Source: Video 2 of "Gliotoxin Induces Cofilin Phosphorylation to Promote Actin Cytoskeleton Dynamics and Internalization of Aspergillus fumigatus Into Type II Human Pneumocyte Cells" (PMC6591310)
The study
The authors examine how the fungal toxin gliotoxin affects the actin cytoskeleton of human A549 type II lung epithelial cells, and their interaction with conidia (spores) of Aspergillus fumigatus.

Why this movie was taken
It is live imaging of host-cell actin in the presence of conidia; no gliotoxin treatment is stated for it. A549 cells were transfected with LifeAct (red, marks F-actin) and, 48 h later, conidia of A. fumigatus ATCC13073 expressing GFP (green) were added. Single two-colour panel, spinning disk confocal, 40x objective, 37°C, 5% CO2. Stated interval 2 min per frame; the printed clock (h:min:s) runs from 00:00:00 to 06:17:54. Scale bar 25 µm as captioned.

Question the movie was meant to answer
How do the host cell's F-actin and the conidia behave relative to each other over time, and where?

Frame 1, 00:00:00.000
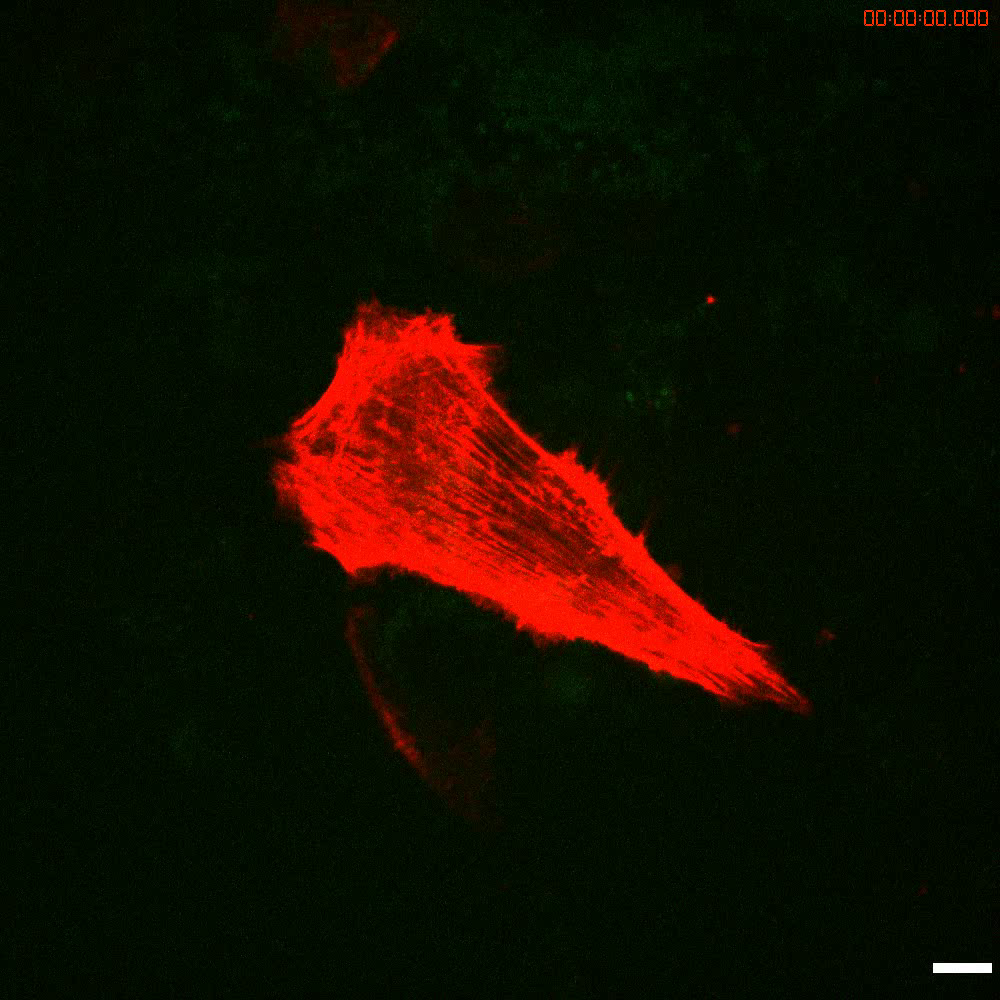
The system is a human type II lung epithelial cell meeting *Aspergillus fumigatus* spores. The cell's actin cycles between monomers and filaments. Bundled with myosin, the filaments form stress fibres that pull on adhesions, while growing networks push the cell edge outward. In other work, A549 cells can use this same machinery to wrap and engulf conidia, which are only 2–3 µm across when dormant and swell over several hours at 37°C before germinating. LifeAct reports where filaments are dense and GFP marks the fungus, so the movie can ask whether actin gathers where spores touch the cell, and whether spores are taken up or stay outside.

At the start, the transfected cell is well spread and under tension. Parallel stress fibres run along its length and converge on a tapered end, and thick actin bundles brace its concave sides, as expected where the edge is strung between adhesions. The broad end carries ragged, actin-rich protrusions and fine spikes, so it is probably the leading end, though one frame cannot show direction. Neighbouring cells express little LifeAct or none, so the apparently empty surroundings may well be occupied. No distinct conidium is recognisable yet; the faint, diffuse GFP-channel signal is probably cell autofluorescence. I see no actin ring or cup that would suggest uptake.

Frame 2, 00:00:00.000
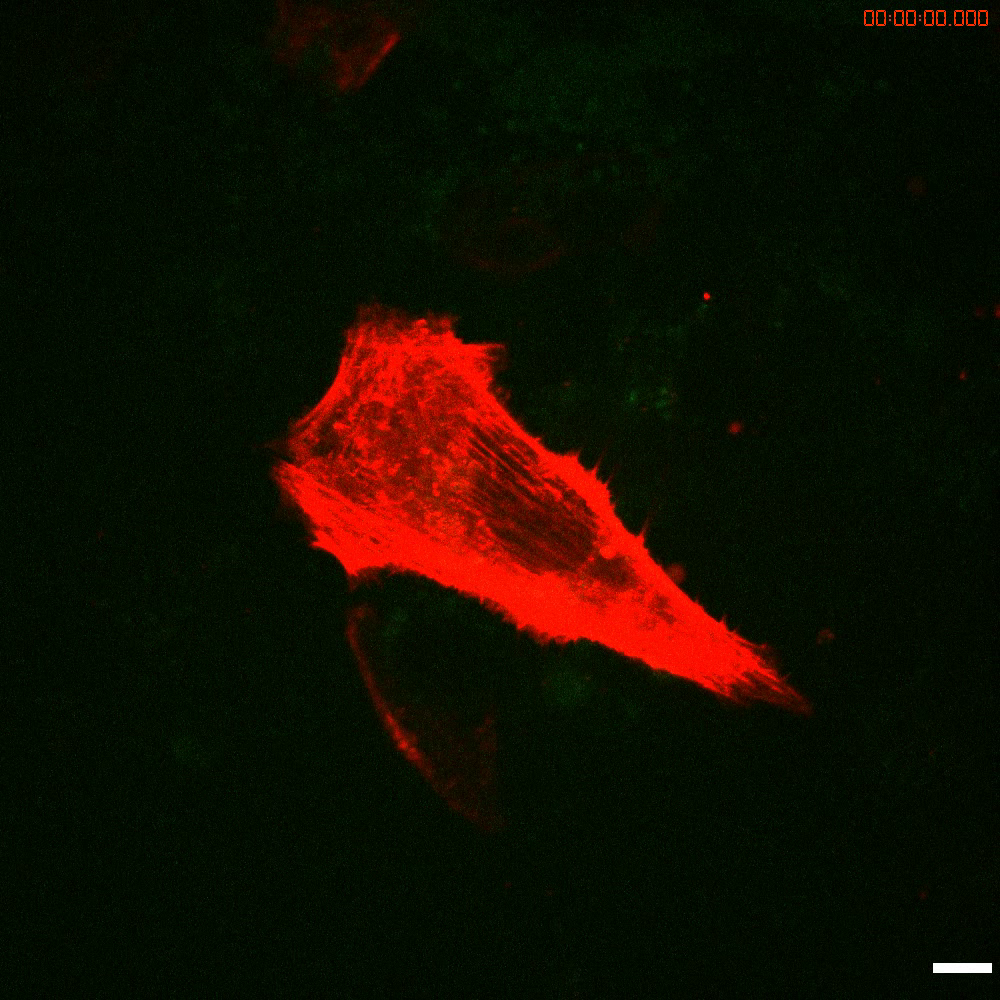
The cell keeps its overall shape and tension while its interior actin looks different. The concave edge bundles, tapered end and fine spikes hold their positions, so the adhesions anchoring them have probably not moved. The broad end has not advanced, so nothing yet supports my guess that it leads.

Inside, many of the long parallel fibres give way to small actin-rich patches, while some fibres remain across a darker oval that may be the nucleus. Stress fibres could be disassembling as actin shifts into cortical patches or around vesicles. More likely, the focal plane now sits higher, leaving the basal fibres and showing cortex nearer the top: the thin tail tip dims while rounded outlines in neighbouring cells sharpen. The clock has not advanced, so no rate can be given.

No distinct GFP-bright conidium touches the cell, so these patches cannot be read as uptake sites.

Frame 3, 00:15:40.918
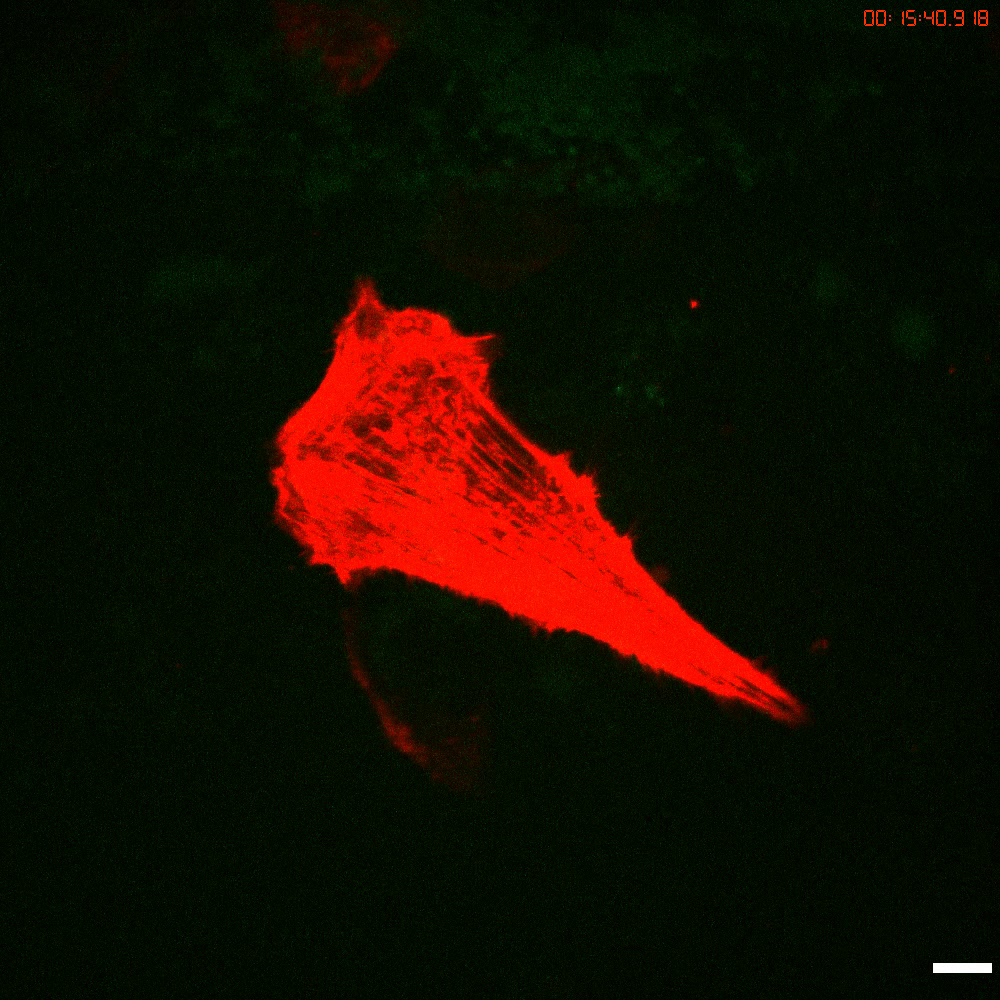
The cell is remodelling its broad end while its tail stays anchored. One corner has pushed out a pointed protrusion roughly 10 µm long by the captioned bar, beside a smoother, rounded lobe, and the notch on the far flank has filled in. Branched actin growth probably drives the broader edges, with bundled filaments supporting the point. This is the first modest sign that the broad end may lead, but the cell body has not clearly migrated.

Stress fibres again run densely through the body and into the tail, which is sharper while a neighbour's outline fades. This fits a focal plane back near the base, strengthening the view that the earlier patches were mostly a change in focus; some real fibre assembly remains possible.

Rounded gaps in the actin are probably vesicles or other organelles. The gap at the new point's base lacks a GFP-bright conidium, so I would not call it an uptake cup. The faint GFP-channel specks lie away from this cell.

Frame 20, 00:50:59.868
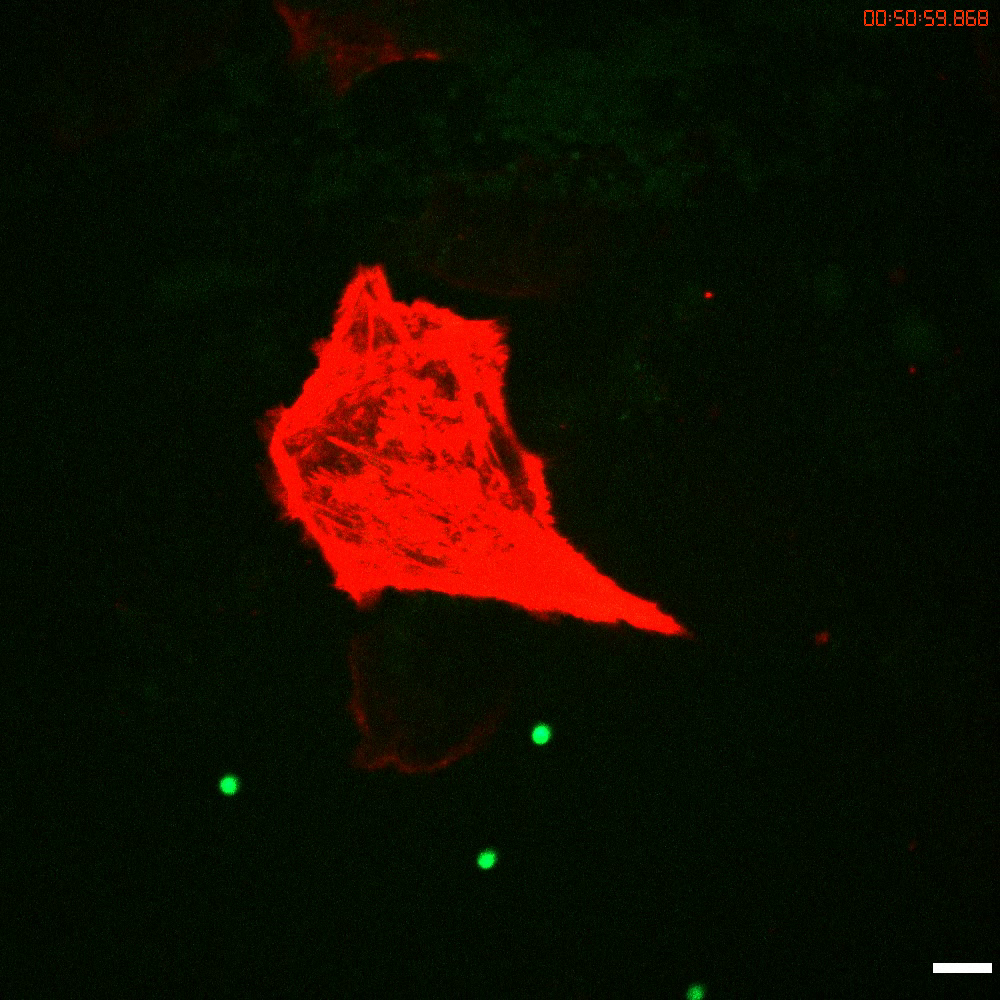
The transfected cell is releasing its rear. Its tail holds for over 20 minutes, starts to slip by about 39 minutes, then recoils quickly between 45 and 51 minutes, leaving the cell about a fifth shorter. Slow slip followed by a snap fits adhesions at the tip failing under myosin-driven stress-fibre tension. The broad end gains only slightly, so this supports a front–rear axis but is more retraction than migration. The side flank loses many thin parallel fibres, leaving a curved actin bundle along its edge.

Round, GFP-bright conidia first appear by 45 minutes, and four are present now. They probably settled into the focal plane from the medium. None touches this cell and its actin shows no local gathering toward them, so contact with these conidia does not explain the retraction.

By the captioned bar they would be about 8 µm wide, too large for fresh conidia even allowing for blur, so the true scale is probably finer than captioned.

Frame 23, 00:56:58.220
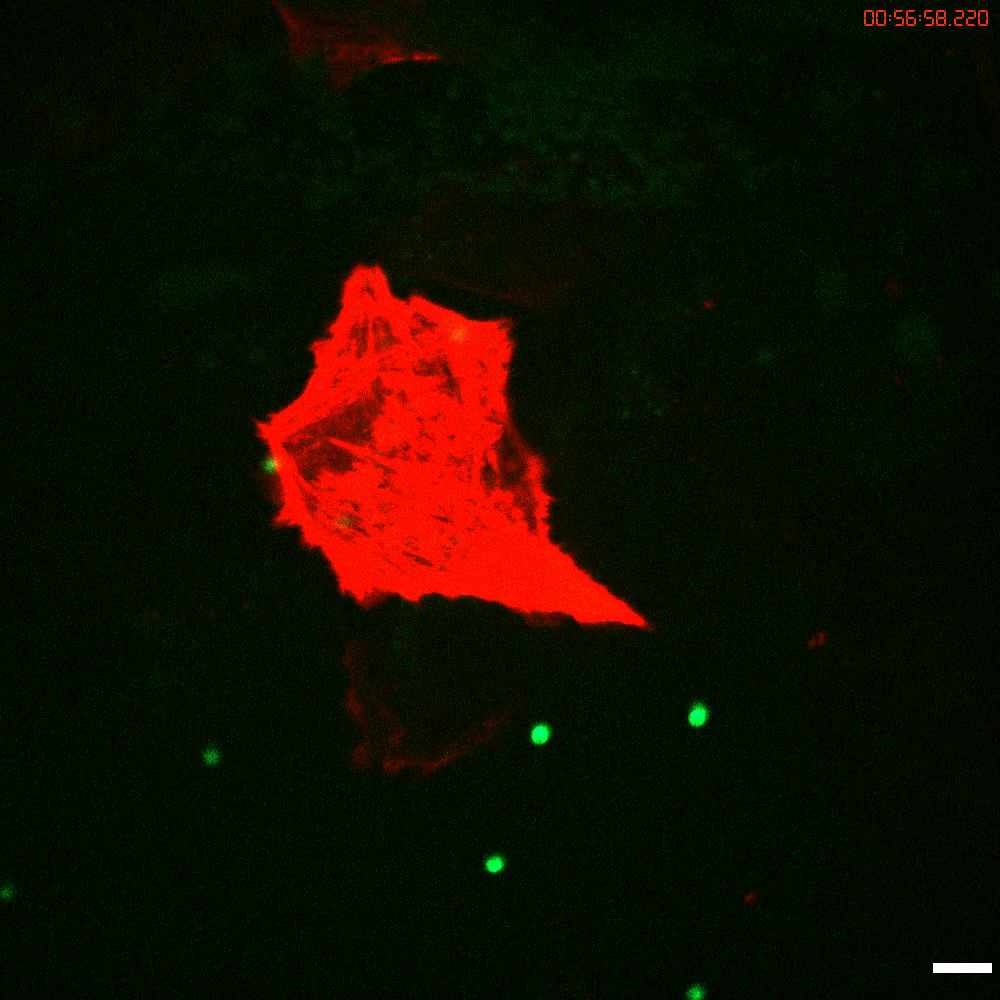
The cell is still pulling in its rear, more slowly now, while conidia reach it for the first time. The tail tip shortens by about two conidium widths over six minutes, with smaller steps each time, as expected if tension relaxes after the earlier adhesion failure. The broad end scarcely advances, so this remains retraction rather than migration.

One conidium drifts to the flank opposite the tail and holds there from about 55 to 57 minutes, so it may have adhered. The pointed actin edge beside it sharpens slightly, but protrusive actin was already there before contact. Two fainter GFP spots overlap the cell; the one near the broad end shifts by more than its own width in two minutes, so it is probably loose on or above the upper surface.

No actin cup or ring is visible at any of them, although the saturated LifeAct signal could hide a weak one. Contact is established in projection, but uptake is not.

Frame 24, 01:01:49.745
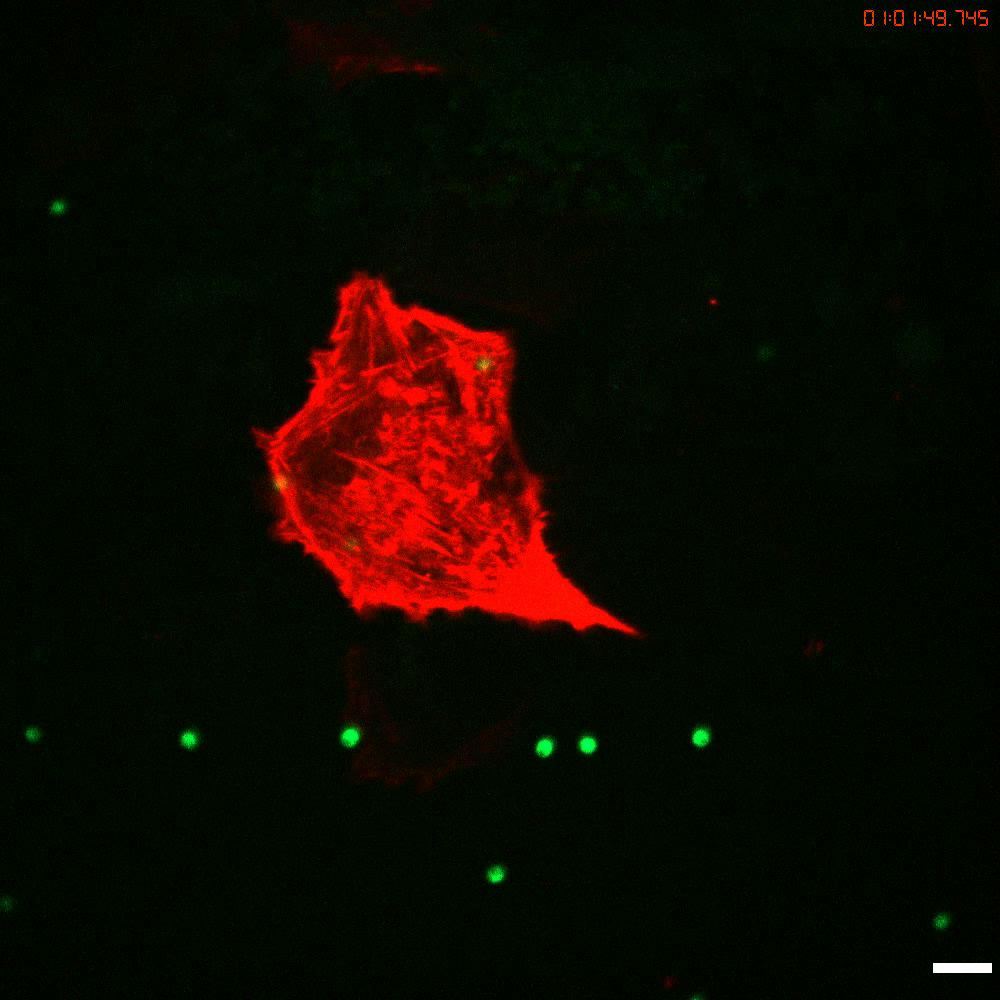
The cell's rear retraction is slowing further. Measured against the neighbours, which shift along with the whole field, the tail tip draws in by less than one conidium width in about five minutes, compared with about two in the previous six. The tail also narrows and one flank becomes more concave, probably because contractile actomyosin is drawing the sides in while adhesion at the tip persists. The broad end still does not advance.

LifeAct is less saturated everywhere, including in neighbours, so the fibres and patches now visible are probably better resolved rather than newly made, and the dimming is not evidence of actin loss.

More conidia have reached the focal plane. The flank conidium stays with the cell and now overlaps its actin edge, which fits adhesion. The faint one over the body shifts only slightly, while the one near the broad end moves over a conidium width toward the corner, so it is still poorly held or being carried on the surface. None shows a distinct actin ring or cup, a stronger negative than before, although the bright cortex could still hide a thin one.

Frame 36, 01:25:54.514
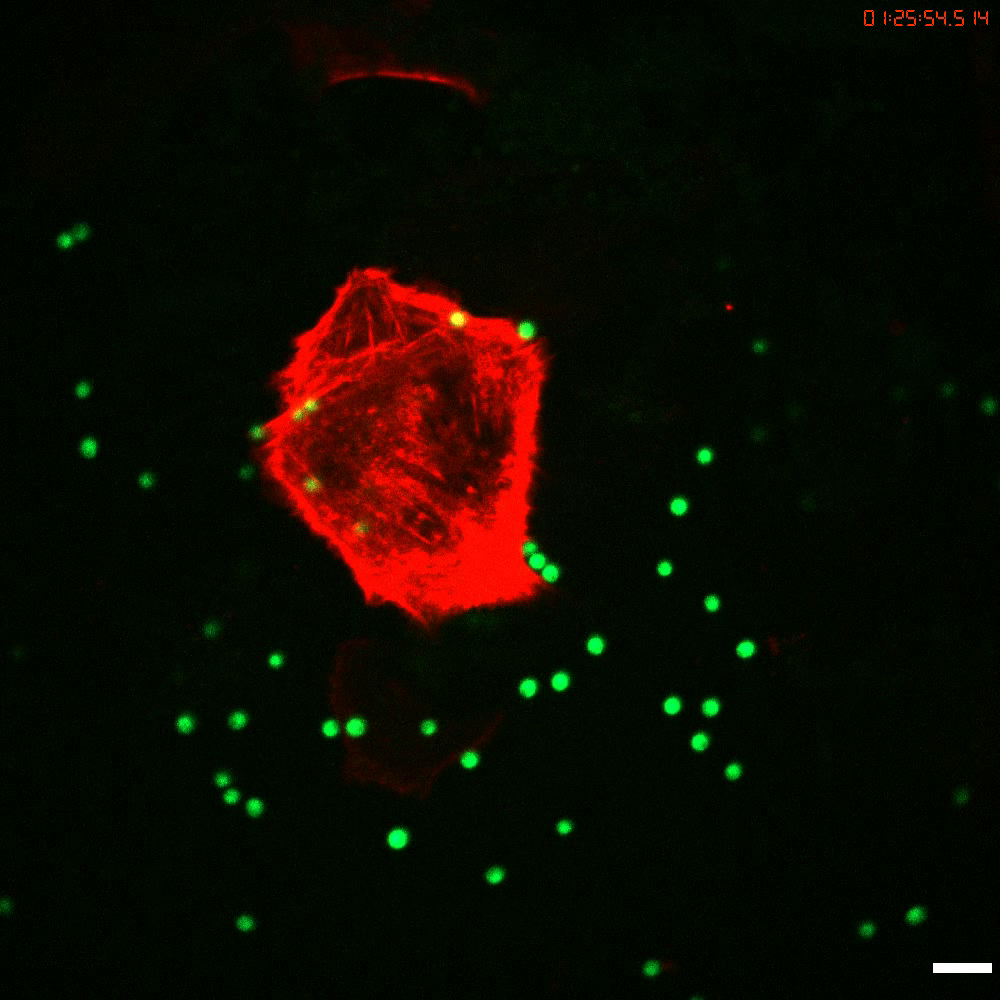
The cell finishes withdrawing its tail and respreads into a compact polygon. The tail thins to a trailing strand, probably a retraction fibre still tethered at its tip, and this is gone by about 1:22. Meanwhile the concave flanks fill in and dense actin thickens along the side next to the lost tail, as contractile and protrusive networks build at the periphery. Interior fibres and patches fade, either from redistribution or partly from a focus shift.

Conidia keep settling across the field, including away from the cell, so sedimentation explains most arrivals. Three collect at the former tail base between 1:10 and 1:22, too late to have started the retraction.

At the broad end, a conidium lying faintly over the cell at 1:06 slides outward past the margin by 1:12, so it was not yet held. The edge then advances by about one conidium width and overlaps it again; a flank pair is overtaken similarly. The first flank conidium shifts inward by nearly two widths, perhaps carried by rearward actin flow. No actin ring or cup is visible, so these could lie above, below or inside the cell.

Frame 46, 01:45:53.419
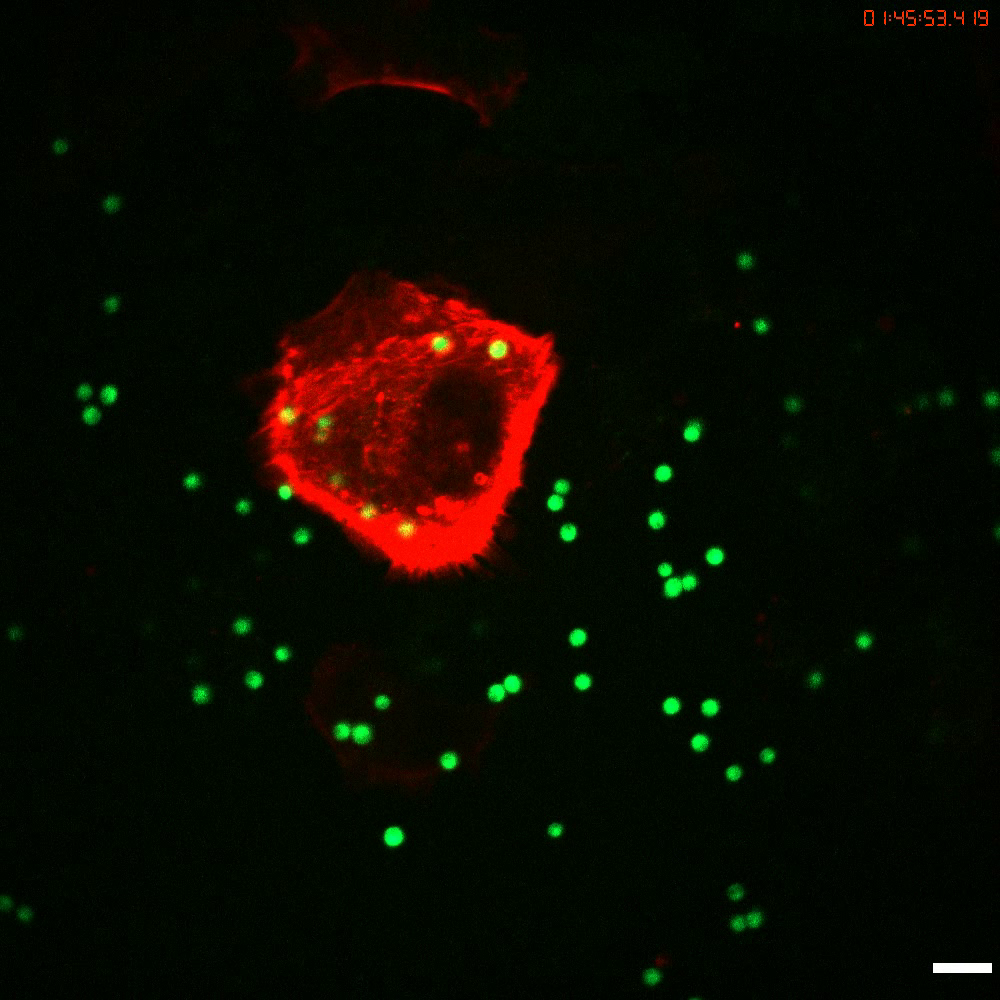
The cell keeps contracting into a more compact shape, while conidia at the broad end move inward over or into it. The former tail side withdraws steadily, losing its corner and leaving fine spikes, probably retraction fibres. Interior stress fibres fade and a dark, probably nuclear, oval emerges, fitting a thicker cell or a higher focal plane.

Two broad-end conidia move about two conidium widths inward while the adjacent corner holds or slightly advances, so edge overtaking alone cannot explain it. Several more have moved in from the opposite flank, so seven or eight conidia now overlap the cell. Rearward actin flow could drag bound spores, or the cell may be engulfing them. The corner spore overlaps dense actin by about 1:36; by 1:40–1:46 both broad-end spores show LifeAct-rich rims, the first candidates for actin cups. Bright cortex close by could still mimic these, and similar actin-rich rings and blobs occur without spores, so uptake remains unproven.

The three conidia at the tail base separate from the retreating edge, so they were not firmly attached. They and several others drift together while another group stays put, perhaps carried by unlabelled neighbours.

